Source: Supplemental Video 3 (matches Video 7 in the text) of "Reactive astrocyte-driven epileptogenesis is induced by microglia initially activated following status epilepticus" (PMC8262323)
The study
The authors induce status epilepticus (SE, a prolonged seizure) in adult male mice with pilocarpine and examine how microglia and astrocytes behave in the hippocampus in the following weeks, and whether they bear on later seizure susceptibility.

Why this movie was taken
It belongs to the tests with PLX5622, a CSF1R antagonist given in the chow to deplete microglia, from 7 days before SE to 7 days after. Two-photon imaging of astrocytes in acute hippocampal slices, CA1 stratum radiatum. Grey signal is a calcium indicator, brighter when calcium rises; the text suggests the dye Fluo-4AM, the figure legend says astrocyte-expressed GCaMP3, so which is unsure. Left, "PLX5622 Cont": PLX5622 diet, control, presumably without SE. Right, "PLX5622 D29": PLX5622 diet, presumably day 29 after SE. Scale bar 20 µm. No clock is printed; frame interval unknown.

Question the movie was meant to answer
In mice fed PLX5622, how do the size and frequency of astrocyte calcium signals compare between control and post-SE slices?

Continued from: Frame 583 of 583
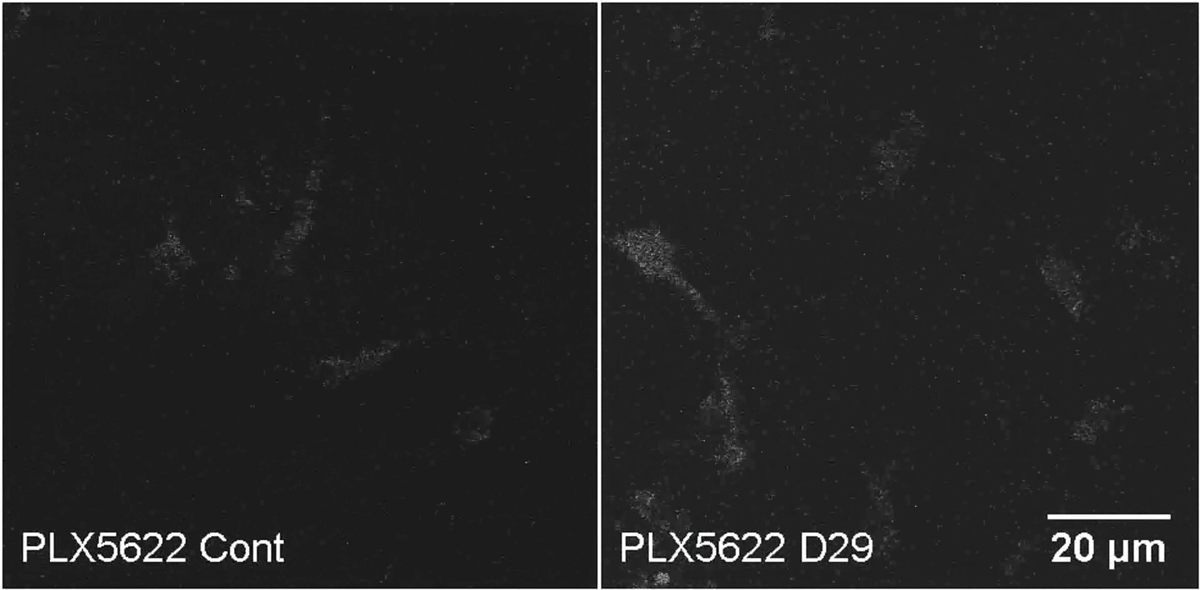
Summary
CA1 astrocytes hold cytosolic calcium low with pumps and, when stimulated, probably release it from the endoplasmic reticulum through IP3 receptors. The paper's own recording before and after 2-APB, which blocks IP3 receptors and some entry channels, fits this: brief rises fell from roughly 105 to 37. In both slices here the cells rested most of the time and fired brief transients.

In the post-SE slice, one soma fired fully (frames 12–30, peak near 17). Most other activity was in processes or fine branches: patches at 120–142 and 184–200 at one site, a thin process at 171–185, a patch at 226, a patch and its process at 239–262, a forked process at 301–318, and the upper central soma's process at 541–552. A patch at the tissue edge stayed raised from about 322 to 520.

In the control slice, the first elongated astrocyte fired at 353–360 and 500–506. The compact astrocyte rose at about 97–120, 167, 300, 360–370, 433–447, 501–508 and 569–576, and the second elongated one rose modestly near 8, 96–112, 191–215, 282–305 and 456. Neuropil patches also came and went.

Somatic events decayed to near baseline, as expected if SERCA and extrusion clear calcium. The triggers were not seen. Slow, steady drift of about 1 µm does not explain these events.

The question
Partly. Astrocytes in both PLX5622 slices signal, and the post-SE slice shows no overall excess. Counting brief rises of at least 20 µm² in the same way gives 37 in control and 38 after SE. Somatic transients are fewer after SE (one, against repeated events in three control cells). The largest rise is of similar order in both (about 49 grey levels after SE, 37 in control), though it lasts longer after SE (about 8 against 4 frames at half height). No ΔF/F is available, the frame interval is unknown, and the two backgrounds differ.

The paper's other movies supply the missing comparison. The same count gives 19 against 48 in the control-diet pair (AIN-76A) and 34 against 138 in untreated control and day 27. So the post-SE excess seen without depletion is absent here, consistent with microglial depletion around SE limiting it. These are single slices with different days and fields, so this illustrates the effect rather than proves it. Microglia have probably repopulated by day 29, since after PLX5622 withdrawal they regain normal density in about 2–3 weeks (PMC11660525). Published results without depletion vary: in rat CA1 2–4 weeks after SE, calcium events were smaller but not more frequent (PMC6028739).

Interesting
1. Calcium can enter the same astrocyte from either end. In the first elongated control cell, the far process and side branch led at 343–354 and the lower end came last; at 501 the lower end led and the far process stayed silent. Local signals also died before the trunk (side branch near 80 and 428, far process near 102). Astrocytes in awake hippocampus show similar inward spread, with some events fading before the soma (PMC11089000). Confidence in the order is fairly high, in the mechanism moderate. Fast volumetric imaging with membrane-targeted GCaMP, with and without IP3R2, would test it.

2. After SE, processes signalled without their somata, some repeatedly: one patch at 135 and 190, and the upper central process at 450 and 544. The thin and forked processes near the lower-right soma (174, 305) are about 8 µm apart, so they are neighbouring branches. The events are secure; a lasting hotspot is a guess. Imaging while blocking channel entry or store release would separate the sources.

3. The compact control soma rose within a few frames of both transients of its neighbour, which would happen about 1% of the time if the two were independent; it also fired alone. Weak spread or shared input could explain this. After SE, no soma visibly recruited another, and coupling is reported to fall after SE (PMC6028739), but this movie does not test it. Dye filling of one cell and IP3 uncaging, with and without a connexin blocker, would.

